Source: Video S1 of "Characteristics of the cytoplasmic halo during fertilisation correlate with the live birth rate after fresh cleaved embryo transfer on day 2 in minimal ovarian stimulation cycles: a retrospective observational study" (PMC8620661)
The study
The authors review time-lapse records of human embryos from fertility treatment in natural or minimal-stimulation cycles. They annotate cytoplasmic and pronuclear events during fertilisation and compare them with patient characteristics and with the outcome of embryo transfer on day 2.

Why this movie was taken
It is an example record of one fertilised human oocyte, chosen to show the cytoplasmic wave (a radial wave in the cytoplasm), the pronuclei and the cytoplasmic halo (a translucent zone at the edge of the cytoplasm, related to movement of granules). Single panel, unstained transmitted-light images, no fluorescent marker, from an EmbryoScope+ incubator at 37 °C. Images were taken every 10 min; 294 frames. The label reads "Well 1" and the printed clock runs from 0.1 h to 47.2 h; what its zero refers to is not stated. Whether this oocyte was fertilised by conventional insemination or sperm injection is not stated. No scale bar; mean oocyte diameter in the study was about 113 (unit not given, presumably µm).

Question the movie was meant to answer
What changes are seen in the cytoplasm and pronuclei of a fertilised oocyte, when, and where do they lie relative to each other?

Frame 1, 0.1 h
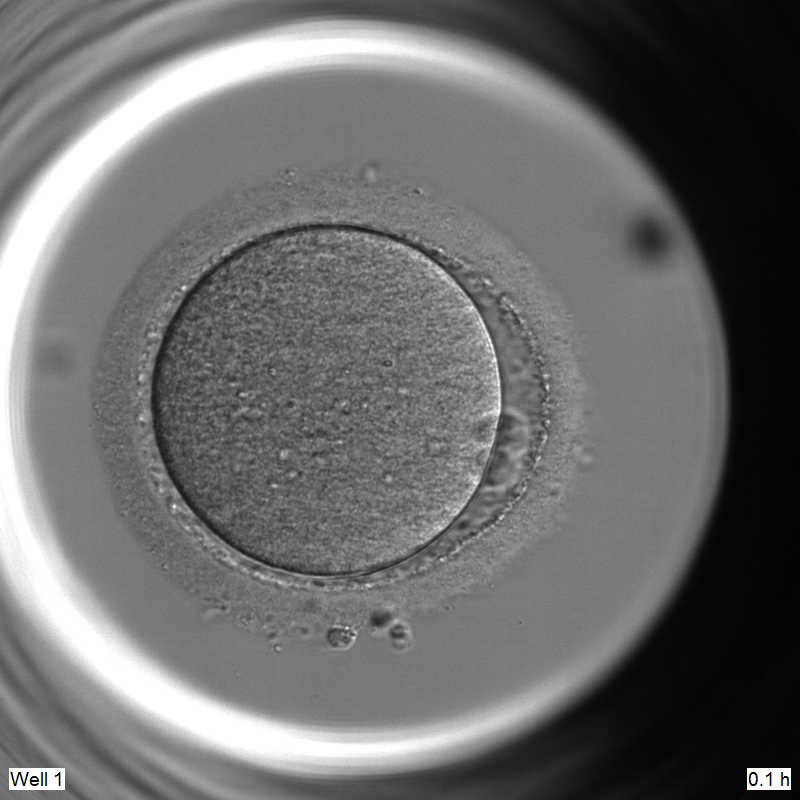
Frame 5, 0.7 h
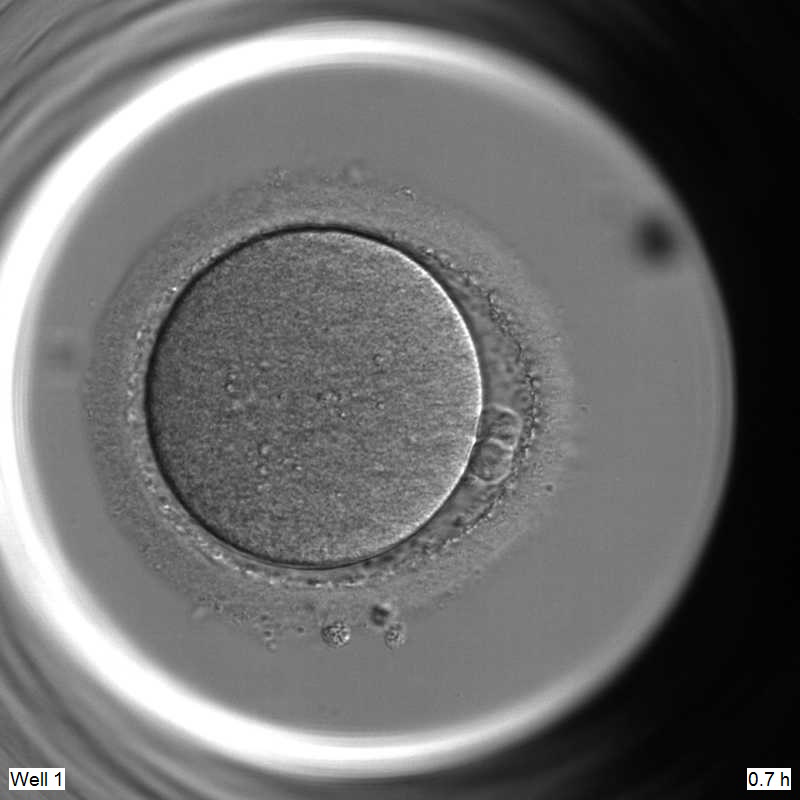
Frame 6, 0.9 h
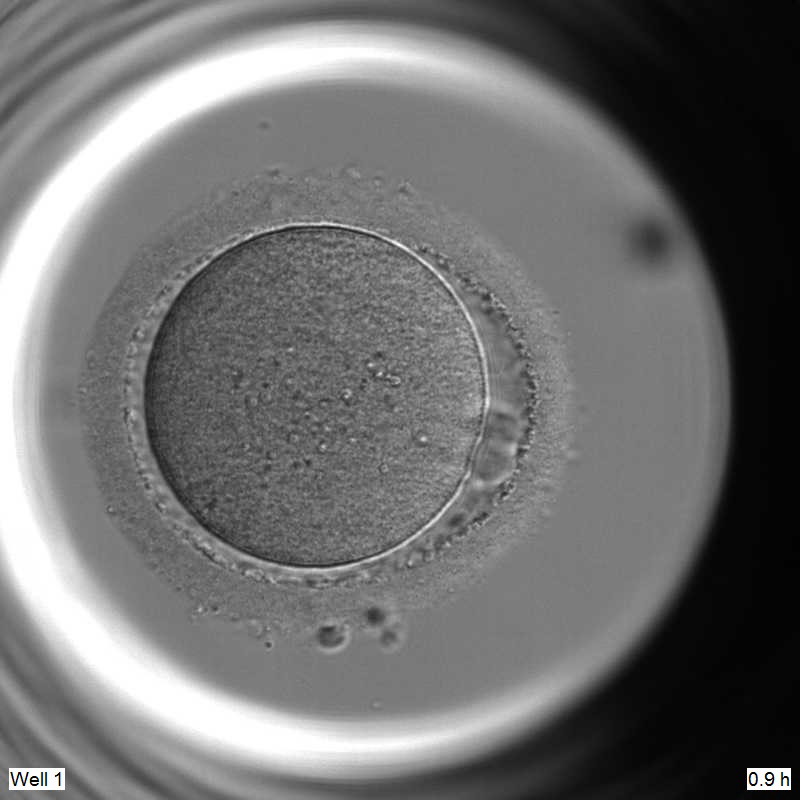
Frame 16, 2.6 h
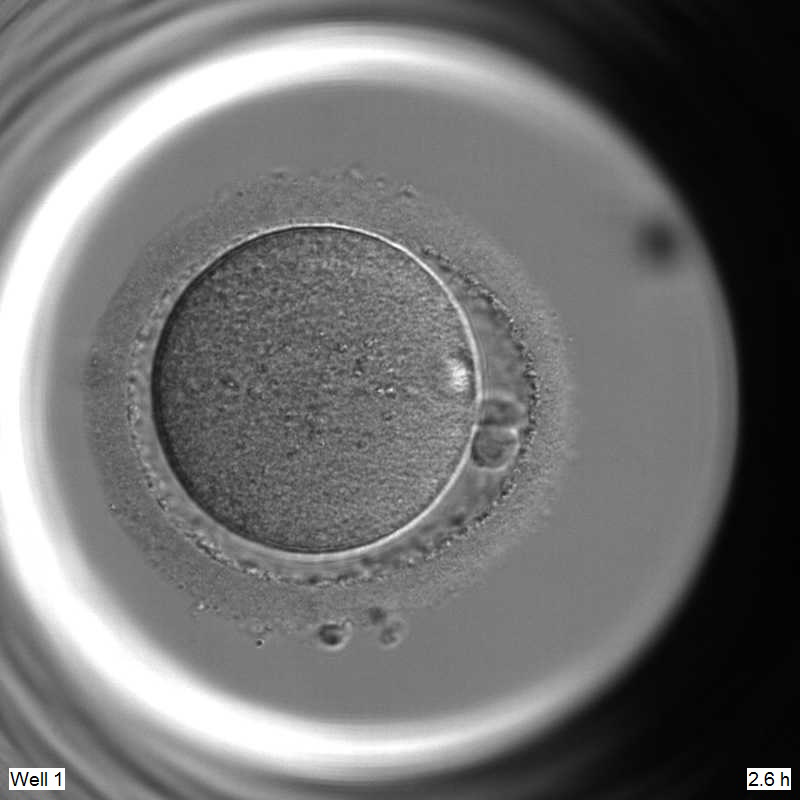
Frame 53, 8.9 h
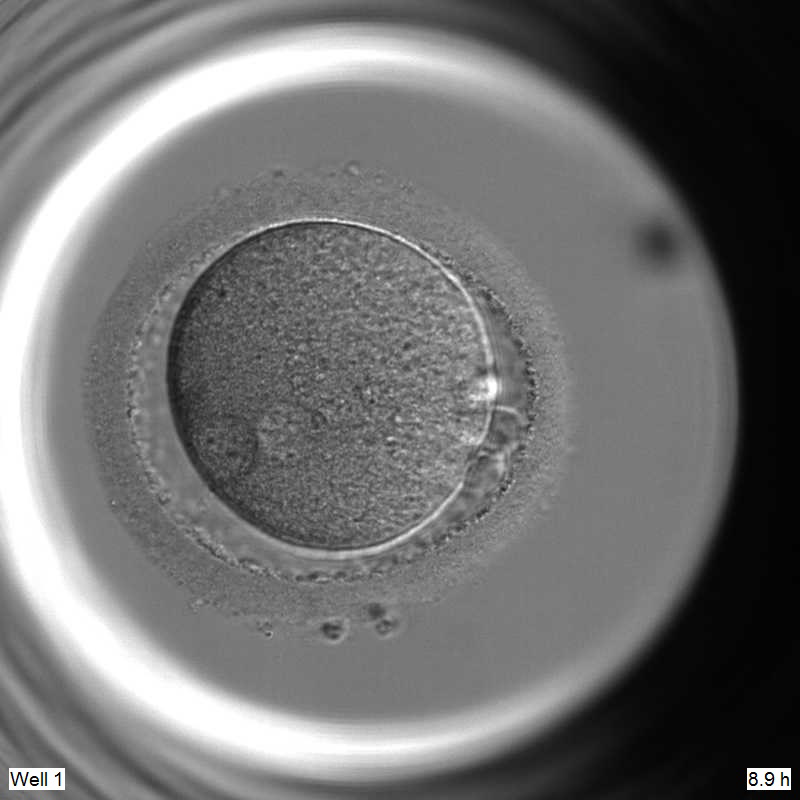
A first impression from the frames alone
Pronuclei form in the wake of the wave, then travel outward to the cortex where the wave began. Seen: a front of reduced fine granularity starts at the far cortex (about 3.9 h) and reaches the centre by about 5.1 h. Pronuclei appear behind it at 6.2-6.9 h. The pair then moves outward, and by about 8.1 h one pronucleus nearly touches the cortex where the wave began. Textbook accounts stress inward centring. Inference: one eccentric organiser, probably the sperm aster near that cortex, first clears organelles and then reels in the pronuclei, so the wave's origin could predict where the pronuclei first gather and perhaps the sperm entry side. One embryo cannot show that this is general.

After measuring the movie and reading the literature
Pronuclei move outward together with flowing inner cytoplasm
In two of two fertilised human eggs filmed, both newly visible pronuclei first moved outward, toward the side where a cytoplasmic wave had begun and together with a flow of the inner cytoplasm, before later drifting back inward.

Untested first: no microtubule label, no sperm entry site, one focal plane, two eggs. The cause is therefore open, and one test went against my first reading.

After fertilisation a wave crosses the egg's cytoplasm and two pronuclei appear. The first reader saw them form behind the wave and travel outward to the cortex where it began, and proposed an eccentric organiser reeling them in.

The movement is real. Granularity falls first around much of the rim, then most strongly away from the polar bodies; the smooth side points to about 194-221° by f30-38. Both pronuclei are clear by f37. The outer one then moves from 0.39 to 0.73 of the egg radius by f48, ending close to the cortex; the other moves from 0.17 to 0.44. Zona debris and a dark landmark granule barely move, so drift and rotation fail. Later both drift slightly inward.

The only other movie repeats it more weakly: 0.45 to 0.58 and 0.26 to 0.45, toward a smooth side at 238-277°, then inward. So 4 of 4 pronuclei move outward, but only 1 of 4 nears the cortex.

The interpretation needs changing. With pronuclei excluded and egg shift subtracted, inner cytoplasm flows toward the wave's side in 15 of 15 steps (main) and 13 of 13 (other), starting before the pronuclei are clear. In main, granules beside the pair move by (-44.5, +18) px and the outer pronucleus by (-44, +31). The pronuclei therefore move with flowing cytoplasm, not through still cytoplasm. Against a pure carrier role, one pronucleus in the other egg moves about twice as far as its neighbouring granules.

I first read this as rebound after an away movement. The corrected test did not confirm that in main (4 of 10 steps, -8 px; the egg itself had shifted -11 px); in the other egg 11 of 14 steps agree, but matching is poor. Recoil and active gel movement are left equally likely. That the wave is a sperm aster is the literature's inference.

The source paper puts the wave at the male pronucleus's initial position and describes movement toward the centre; its text, Fig. 1 and supplements do not report the outward excursion or the flow. The nearest paper opened, on rhesus, reports eccentric pairs, occasional waves, streaming and similar female pronuclear speed. Mouse shows inward migration without large-scale flow; frog extract shows outward co-movement of asters and organelles. Two human accounts of the wave could not be read, so novelty is provisional.

The 902-embryo archive could test it: wave angle, inner flow and both pronuclear paths.

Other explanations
1. Organiser near the cortex reels both pronuclei through static cytoplasm (first reader). For: all 4 pronuclei go to the wave side; in the other egg one outruns the granules. Against: cytoplasm is not static, and flow starts before the pronuclei are clear. About 0.15 in pure form.

2. Passive recoil or active co-movement of aster, organelles and pronuclei: both are forms of the best explanation and are not separated here.

3. Ordinary migration of a female pronucleus to a male one. It fits the presumed female's path and speed (about 0.4 µm/min, as in rhesus), but not the outward movement of the outer pronucleus or of granules. Parental identity is inferred from nearness to the polar bodies. About 0.1.

4. Depth, focus, drift or rotation. Zona and cortical landmarks are still, so drift and rotation fail; a depth component cannot be excluded in a single plane. About 0.05.

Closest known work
Nearest: PMC6814755 (rhesus IVF/ICSI time-lapse; passages opened). Same: eccentric pronuclear pair, occasional cytoplasmic wave from the aster, presumed streaming that displaces sperm heads, contraction-expansion cycles, female pronuclear speed 0.39-0.69 µm/min. Left as new: an outward excursion of both pronuclei toward the wave's side, with measured co-flow of inner cytoplasm, in human zygotes (2 of 2); not found in the passages read.

PMC8620661 (source, opened): wave begins where the male pronucleus appears; no outward travel or flow.

PMC7864974 (mouse; passages opened): inward migration, no global large-scale flow by PIV.

PMC7759381 (frog egg extract; passages opened): asters, organelles and actin co-move outward as a gel; no pronuclei or fertilisation wave.

PMC7072840 and PMC13300789 (reviews; keyword passages): no match.

Not available and unread: the source's ref 13 and ref 41 of PMC6814755, early human accounts of the wave. Either could already describe this.

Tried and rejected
- My first version called this a rebound. The away phase from a check did not survive egg-shift correction in main (4 of 10 steps, -8 px), so rebound is demoted to one untested cause.
- A check windows also overlapped the pronuclei; a check excludes them.
- A first kymograph saturated; replaced by log-ratio maps.
- Pronuclear displacement lines in a check used wrong columns and are ignored.
- Unmatched flow windows were not read as zero motion.
- A refocus jump between frames 6 and 7 lies outside the interval used.
- Not runnable: microtubule or centrosome label, sperm entry side, insemination method, other focal planes, other zygotes of the archive.

